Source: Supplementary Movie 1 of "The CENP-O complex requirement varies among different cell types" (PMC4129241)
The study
CENP-U belongs to the CENP-O complex, a group of proteins present at kinetochores throughout the cell cycle. The authors remove the gene in mice, mouse embryonic stem (ES) cells and mouse embryonic fibroblasts, and compare these with chicken DT40 cells.

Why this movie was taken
It is one of three time-lapse examples of living CENP-U-deficient mouse ES cells. The cells carry one deleted and one loxP-flanked CENP-U allele; 4-hydroxytamoxifen activates Cre recombinase, which removes the remaining copy. Histone H2B-RFP, shown in greyscale, marks nuclei and chromosomes. There is a single panel, with no control cells beside it. Imaging was confocal with a 60x oil lens at 38 °C, with z-sections 0.3 µm apart and one time point every 5 min. A clock, apparently hours:minutes, is printed in the last frame (01:15) but not in the first; what its zero marks is not stated. The scale bar is probably 10 µm, as in the matching figure.

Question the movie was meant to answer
How do the chromosomes and nuclei of ES cells lacking CENP-U look and behave over time?

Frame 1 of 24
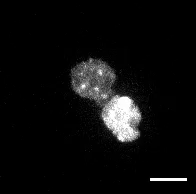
These mouse ES cells divide quickly and must pass a full chromosome set to each daughter. Kinetochores, built on centromeric chromatin, bind spindle microtubules; once all are attached the checkpoint lets anaphase start, and the sister chromatids separate. CENP-U, as part of the CENP-O complex, sits at kinetochores throughout the cycle, and in other work this complex supports stable microtubule attachment and recovery from spindle damage. With CENP-U removed, the movie asks whether chromosomes still align and segregate, and whether nuclei keep a normal form. H2B-RFP reports only the chromatin, so spindle, kinetochores and membranes are unseen.

Two neighbouring nuclei are present, and neither shows separate chromosomes or a metaphase plate. The dimmer one is in interphase: its chromatin fills a roundish body about 11 µm across, with a few bright foci that are probably chromocentres, the clustered pericentromeric heterochromatin typical of mouse cells. A dimmer lobe extends about 4 µm from it to the contact with the other cell; this could be a nuclear bud, a micronucleus or chromatin stretched by the cell's cortex. Its neighbour carries much more H2B-RFP signal and is misshapen, with a notch setting off a lobe at one end and a rounded, saturated body about 3 µm across at the other. These could reflect an earlier faulty division, but also ordinary nuclear folding, a second overlapping nucleus or cell death. The brightness may mean higher reporter expression or denser chromatin; saturation hides the texture that would distinguish them.

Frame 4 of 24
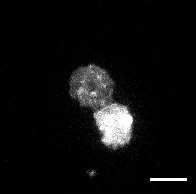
The misshapen cell is rapidly reshaping its chromatin mass, which looks unlike an ordinary division. Over about 15 min its lobes come and go between successive 5 min time points and its edge turns ragged before becoming smoother again, while its projected area stays near 110 to 125 µm². A compact, rounded, saturated body about 3 to 3.5 µm across persists and shifts from beside the neighbouring nucleus to the mass's far flank. A stable fold or simple overlap now fits poorly. A soft nucleus pushed about by a motile or blebbing cortex would explain the shape changes; early apoptosis would too, but the main mass has not shrunk or broken up. Disordered prometaphase chromosomes remain possible, though no arms or plate are resolved. Loss of CENP-U could have led here through an earlier bad mitosis, but none was seen.

The neighbour stays in interphase, keeping its chromocentres. Its lobe at the contact persists through several time points and then becomes short or partly hidden, while the main nucleus is indented and rounds again, as a soft ES nucleus can. A small H2B-positive body newly appears apart from both, perhaps a chromatin fragment or apoptotic body that drifted in; its origin is unseen.

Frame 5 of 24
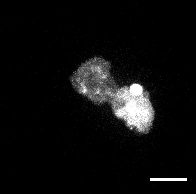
The misshapen cell now shows a clear split in its H2B-RFP: one part is packed into a smooth-edged, saturated sphere about 3.5 µm across, while the rest is dimmer and uneven. The sphere, probably the compact body noted before, stands out at the cell's edge. Its roundness fits pyknotic chromatin, collapsed in apoptosis, and makes disordered prometaphase chromosomes less likely, although saturation hides any internal structure. Alternatively, it is a condensed micronucleus, or an apoptotic body from another cell stuck to, or engulfed by, a living one. The dimmer material could be an ordinary, less condensed nucleus or H2B leaking into blebbing cytoplasm. In 5 min the mass also elongates and swings several micrometres around its neighbour, as contracting or blebbing cortex could drive.

The neighbour keeps its interphase chromocentres but is angular and indented again, and it once more reaches toward the contact with a broad lobe, probably through mechanical deformation. The small separate body is gone, likely having drifted out of view. No segregation has been seen, so a link to CENP-U loss remains unproven.

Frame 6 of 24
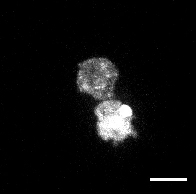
The misshapen cell is still changing shape, but its condensed sphere is stable. Over 5 min the dense part of the H2B-positive mass shortens from roughly 15 to 12 µm and pivots further around its neighbour. It now has a dim, rounded bulge at the contact and faint, ragged protrusions on the far side. Protrusions this dim, with soft edges, look more like H2B-RFP in cytoplasmic blebs, or thin nuclear folds, than chromosome arms. A lobed nucleus deformed by a motile cell's cortex explains the change as well as leakage from a failing nucleus does.

The sphere stays about 3.5 µm across and moves along with the mass, so it is probably held in or on this cell. That fits pyknotic chromatin, a condensed micronucleus or an engulfed apoptotic body equally well. The rest of the chromatin has not collapsed or fragmented, so death is possible rather than probable.

The neighbour rounds up again apart from a small lobe at the contact, and keeps its interphase foci, consistent with reversible mechanical deformation. Neither cell shows a mitotic figure.

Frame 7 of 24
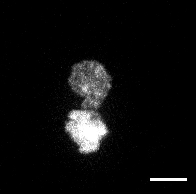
The misshapen cell is still reshaping rapidly. Within 5 min its H2B-positive mass shifts about 8 µm, loses the faint protrusions and most of the dim bulge, and pushes out blunt, bright lobes. Such quick turnover fits an active, perhaps blebbing cortex that deforms the nucleus or carries H2B-RFP into blebs. The mass is still about 12 µm across and has not broken up, so apoptosis remains possible but is not visibly progressing. The condensed sphere can no longer be picked out. It has probably rolled over or behind the saturated chromatin, because nothing shows it dissolving or leaving.

The neighbour's lobe at the contact, seen on and off since the start, is now a distinct, narrow protrusion about 3.5 µm long. A lobe that keeps returning on the side facing the other cell suggests local pulling or squeezing of soft interphase chromatin there, although nuclear herniation or an overlapping micronucleus could look alike. Neither cell shows a mitotic figure, so this shape change cannot be tied to a segregation error.

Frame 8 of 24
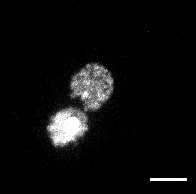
The misshapen cell has pulled its lobes back into a rounder mass about 11 µm across, so the deformation of the last interval was reversible, as with a contractile or blebbing cortex. The mass also shifts about 5 µm around its neighbour. A saturated, rounded body about 4 µm wide is visible again, now inside the mass with dimmer H2B-RFP around its neighbour-facing side. It is probably the earlier sphere, which supports the idea that it was hidden rather than lost. Pyknotic chromatin or an engulfed apoptotic body both still fit; the mass has not fragmented, so death is not visibly advancing.

The neighbour's narrow protrusion has largely merged into its nucleus as a broad lobe. This favours stretched, soft chromatin over a separate micronucleus. A notch now faces the bright cell, with a bright focus, probably a chromocentre, at its edge. Its chromatin looks slightly brighter and grainier, which may only be a focus change; no condensed chromosomes are resolved.

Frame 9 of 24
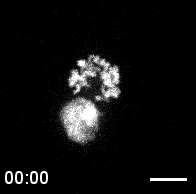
The dimmer neighbour has entered mitosis. In one 5 min interval its evenly filled interphase nucleus has become clumps and short, arm-like pieces of condensed chromatin with dark gaps between them. The smooth nuclear outline is gone and the chromosomes spread over about 14 µm, so the nuclear envelope has probably broken down, although late prophase can't be excluded without an envelope marker. They form an incomplete ring around a chromatin-poor centre; in other cells, early prometaphase chromosomes often surround the forming spindle this way. The clock starts here at 00:00, so the authors probably set zero at mitotic entry. CENP-U loss therefore hasn't blocked condensation; alignment is still to be tested. The graininess in frame 8 was probably early condensation rather than focus, and the notch may have been a centrosome pressing on the nucleus.

The bright cell rounds up and its diffuse H2B-RFP dims, leaving the 4 µm condensed body distinct. Collapsed chromatin within a dying cell still fits, but a focus change could contribute.

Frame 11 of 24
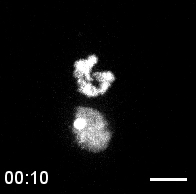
The mitotic cell is in prometaphase, with its spindle probably gathering the chromosomes. By 00:05 most chromatin has drawn into a dense mass about 9.5 µm wide, but a cluster about 4 µm across lies apart, joined only by faint signal. By 00:10 this cluster is no longer separate, and the chromosomes form an open, curved band around a chromatin-poor centre, about 11 µm across against 14 µm at entry. A tilted ring around the spindle would explain both views, as would a late-congressing cluster joining the rest. So kinetochores without CENP-U probably still engage microtubules, but there is no flat plate yet, and at 10 min this is not clearly a delay.

The other cell briefly becomes two-lobed, then a single oval again, so its reversible reshaping continues. Its round, saturated 3.5 µm sphere now sits at the edge of dim, smooth H2B-RFP in which no chromocentres are resolved. The area of this dimmer material has hardly changed, as expected of an intact nucleus beside an engulfed apoptotic body or condensed micronucleus. Pyknotic chromatin with H2B released into the cytoplasm could look alike, so the sphere's identity stays open.

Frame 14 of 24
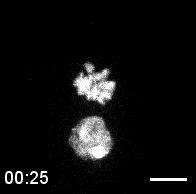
The mitotic cell is still in prometaphase, and its chromosomes have become a more compact but untidy group. By 00:15 the open band had closed into a rosette, with chromosome arms pointing outward around a small chromatin-poor centre. In human cells such rosettes are typical of early prometaphase, when kinetochores bind the sides of microtubules [PMC5832872]. The group is notched open on one side at 00:20; by 00:25 the centre has largely filled, but several clumps project, and one about 3 µm across is barely joined to the rest. These may be chromosomes still congressing without CENP-U, or arms of a tilted plate. The overall span stays near 11.5 µm and sisters have not separated. The checkpoint may still be holding anaphase, although 25 min alone doesn't show a delay.

The neighbour keeps changing outline, while its saturated sphere moves about 7 µm to the far edge within 5 min, then stays near there. Its constant size suggests a discrete body, pyknotic or engulfed. The dimmer H2B-RFP is now patchy, with a darker zone that could be a vacuole or nucleolus, so a surviving nucleus remains possible.

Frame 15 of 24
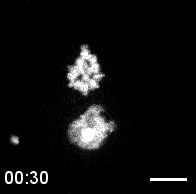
The mitotic cell still hasn't built a compact metaphase plate 30 min after entry. Its chromosomes have rearranged into an open meshwork, spanning about 14 by 10 µm instead of roughly 11.5 µm each way, with three or so chromatin-poor gaps and a tapered end. The nearly detached clump is no longer separate; it may be the tapered tip, but the group has also shifted about 4 µm and probably turned, so its identity is uncertain. The spread could mean that chromosomes lacking CENP-U are loosely held or still oscillating, or that a rotating spindle shows the same array more face-on. Sisters haven't separated, which fits a checkpoint still on, though without controls this isn't clearly a delay.

The neighbour extends two dim H2B-positive lobes, supporting continued blebbing, while its saturated body moves about 5 µm to overlie the centre. A small H2B-positive body, about 2.5 µm across, appears far from both cells and probably drifted in, since neither cell is seen shedding it.

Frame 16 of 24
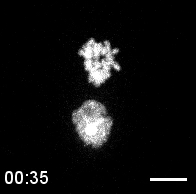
The mitotic cell remains in prometaphase at 35 min, and its chromosomes are still being rearranged rather than settling onto a plate. The array spans about 13 by 11.5 µm, almost unchanged, but its gaps have shrunk to one main opening. Its narrow, dense end now faces the neighbour, whereas the tapered tip pointed away 5 min earlier. Together with a shift of about 4 µm, this fits a turning spindle, though chromosomes moving within the array would look similar. Two short, rod-like pieces, probably arms of chromosomes at the edge, stick out on one side. They stay attached to the group, so they don't demonstrate failed congression. Sisters haven't separated, consistent with continued checkpoint activity; CENP-U loss might be weakening attachments, but this view can't show that.

The neighbour has drawn its two lobes into a broader, smoother outline, so they were reversible, bleb-like deformations. Its saturated body keeps its size and barely moves, while the dimmer H2B-RFP still surrounds it without fragmenting. Death is therefore not visibly advancing.

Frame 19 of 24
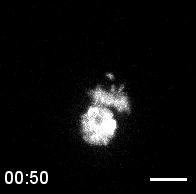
The mitotic cell has now gathered most of its visible chromosomes into a plate-like array, apparently leaving at least one behind. The array narrows to about 12 by 8 µm and loses its openings by 00:45; by 00:50 it is a band about 12 µm long and 5 µm thick, with two thin arms projecting. A separate 2 µm piece lies about 6 µm from its midline, on the side to which the arms point. This fits a metaphase plate seen edge-on, with an uncongressed chromosome near a pole. In human cells depleted of CENP-Q, another CENP-O-complex protein, most chromosomes likewise form a plate while a few stay near the poles [PMC4282051]. Early anaphase is the alternative: the band would be one sister set, with trailing arms, a laggard and its partner out of view. The band carries only about half the summed signal of 5 min earlier, so part of the chromatin is probably outside the imaged depth, and a missing sister set is not excluded. The array has also shifted about 12 µm to lie against the neighbour.

The neighbour briefly lobes, then rounds up to about 10 µm. Its saturated sphere moves to the edge, bulges out there, then blends into brightened H2B-RFP. Death still isn't clearly advancing.

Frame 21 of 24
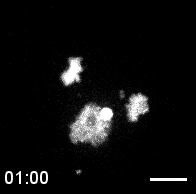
The mitotic cell has gone through anaphase and left some chromatin behind. At 00:55 two sets of sister chromatids are about 9 µm apart, with arms trailing from both and pieces of chromatin lying in the gap. By 01:00 the sets are compact and about 20 µm apart, as expected from spindle elongation and daughters moving apart. A dim piece about 2 µm long remains between them, close to one daughter. It is probably a lagging chromosome or fragment that could form a micronucleus. Merotelic attachment, one kinetochore held from both poles, commonly causes this, and the checkpoint does not always detect it [PMC2878296]. Weak attachment without CENP-U might favour it, but one cell without controls can't show that.

The sets gained about 11 µm in the last 5 min, so at 00:55 they had probably been separating for only a few minutes. That makes metaphase the likelier reading at 00:50 and places anaphase onset about 50 to 55 min after entry, though just-started anaphase at 00:50 remains possible. One daughter is brighter, perhaps through focus rather than unequal chromatin.

The neighbour's sphere stands out again at its edge, so it was not lost, and its dimmer chromatin hasn't fragmented.

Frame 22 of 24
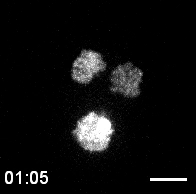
The mitotic cell's daughters are leaving mitosis and rebuilding their nuclei. Within 5 min each compact chromatin set, about 5.5 by 8.5 µm, has swollen into a dimmer, grainy nucleus about 9 µm across, as expected when chromatin decondenses inside a re-forming envelope. That comes 10 to 15 min after probable anaphase onset, so CENP-U loss hasn't blocked exit. Both outlines are lobed, which is common in new nuclei, though unevenly gathered chromosomes could add to it. The nuclei have moved from about 20 to 11 µm apart, probably as the daughters relax and re-adhere after division.

The piece left between them is no longer visible. It may have joined a daughter nucleus or lie out of focus as a micronucleus, so the error's outcome is unresolved. One daughter now gives only about two thirds of its sister's summed H2B-RFP, although the two sets were similar when compact; clipping then or depth now could cause this, so it doesn't by itself show unequal inheritance.

The neighbour contracts again into a bright, round mass about 11 µm across, its condensed body still distinguishable at the edge. Earlier rounding reversed, so this isn't clear progress toward death.

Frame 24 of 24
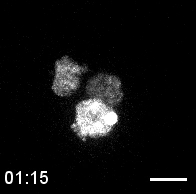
The division has ended in two interphase-like nuclei, so this cell lacking CENP-U completed chromosome segregation and nuclear reassembly despite the chromatin left behind in anaphase. By 01:15 the daughter nuclei have expanded slightly to about 10 µm, consistent with continued decondensation, and no condensed chromosomes are resolved. The dimmer one has become rounder. Its sister looked oval at 01:10 with a dark patch, possibly a re-forming nucleolus, but is now bent, with a faint 2 µm projection toward the dimmer daughter. That may be soft chromatin deformed by the cell's cortex, or the trailing piece now joined to the nucleus. No separate micronucleus is visible, though one could be out of focus, so equal inheritance remains untested.

The bright cell lobes again, then partly smooths, and its saturated sphere bulges from the edge, still about 3.5 µm across. A persistent dim centre could be a nucleolus or vacuole. Its chromatin still covers about 110 µm², as at the start, after almost two hours without fragmentation. In a companion movie of this study, an apparently dying nucleus broke into bright, condensed pieces within about 20 min. A living nucleus beside an engulfed apoptotic body or condensed micronucleus is therefore the likelier reading here, though death isn't excluded.

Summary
Kinetochores attach chromosomes to spindle microtubules, and the spindle checkpoint delays anaphase until they are attached. H2B-RFP reports the chromatin alone, so the spindle and checkpoint are inferred. Through the first eight time points, about 35 min, one CENP-U-deficient ES cell stayed in interphase. Its soft nucleus carried a changing lobe on the side facing a brighter, constantly reshaping cell. At 00:00 (frame 9) its chromosomes were condensed and dispersed, probably with the envelope broken down. From 00:05 to about 00:45 they gathered into rings, rosettes and irregular clusters, as in prometaphase. By 00:50 the visible chromosomes mostly formed a plate-like band, with one piece about 6 µm away. At 00:55 sisters had separated, leaving chromatin between them, and by 01:00 the two sets were about 20 µm apart. The chromatin decondensed from 01:05, and two interphase-like nuclei remained at 01:15. The bright cell never divided. It kept a compact, saturated 3–4 µm body, sometimes hidden, and its chromatin neither shrank steadily nor fragmented over nearly two hours.

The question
The movie answers this partly. One ES cell lacking CENP-U condensed its chromosomes (frame 9), gathered most of them into a probable plate (frame 19), separated sisters (frames 20–21) and rebuilt two nuclei (frames 22–24), so CENP-U loss did not block division here. Division was imperfect: a piece lay off the band in frame 19 and chromatin lagged in frames 20–21. The daughters are bent or unevenly bright at the end, but no separate micronucleus is seen. Anaphase probably began 50–55 min after the clock started. The study's two other examples of CENP-U-deficient cells also show pieces off the plate and trailing chromatin, but have separated their sisters by 35 and 40 min, so this cell is the slowest of three. All three lack CENP-U; without controls, neither the timing nor the errors nor the bright cell's state can be attributed to its loss, and deletion isn't verified in these cells.

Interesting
First, sisters separated within about 5 min of a piece lying off the band (frames 19–20). It may be a polar chromosome whose attachment satisfied the checkpoint, a chromosome that just congressed, or an early anaphase fragment. In HeLa cells depleted of CENP-Q, chromosomes linger near the poles and some cells enter anaphase with them unaligned [PMC4282051]. Confidence that chromatin was misplaced is moderate to high; the cause is uncertain, and about half the band's signal is missing in frame 19. Imaging every 30 s with centromere, tubulin and Mad2 markers, in deleted and undeleted cells, would distinguish these.

Second, the bright cell's saturated sphere keeps its size while moving around the dimmer chromatin (frames 11, 24). It could be pyknotic chromatin, a condensed micronucleus or an engulfed apoptotic body. Confidence that it is a discrete body is high, in its identity low. Membrane, lamin, lysosome and caspase-3 reporters would test this.

Third, the mitotic cell's nucleus had a lobe facing the bright cell from the first frame, 40 min before condensed chromosomes appear; it narrowed to a protrusion in frame 7, and the nucleus became notched and grainier in frame 8. Because the lobe long precedes mitosis, local pulling or squeezing at the contact, or an existing nuclear bud, explains it better than mitotic entry does; the late notch and grain may still reflect a centrosome and early condensation. Confidence is low. Lamin and centrosome imaging in isolated cells could test it.

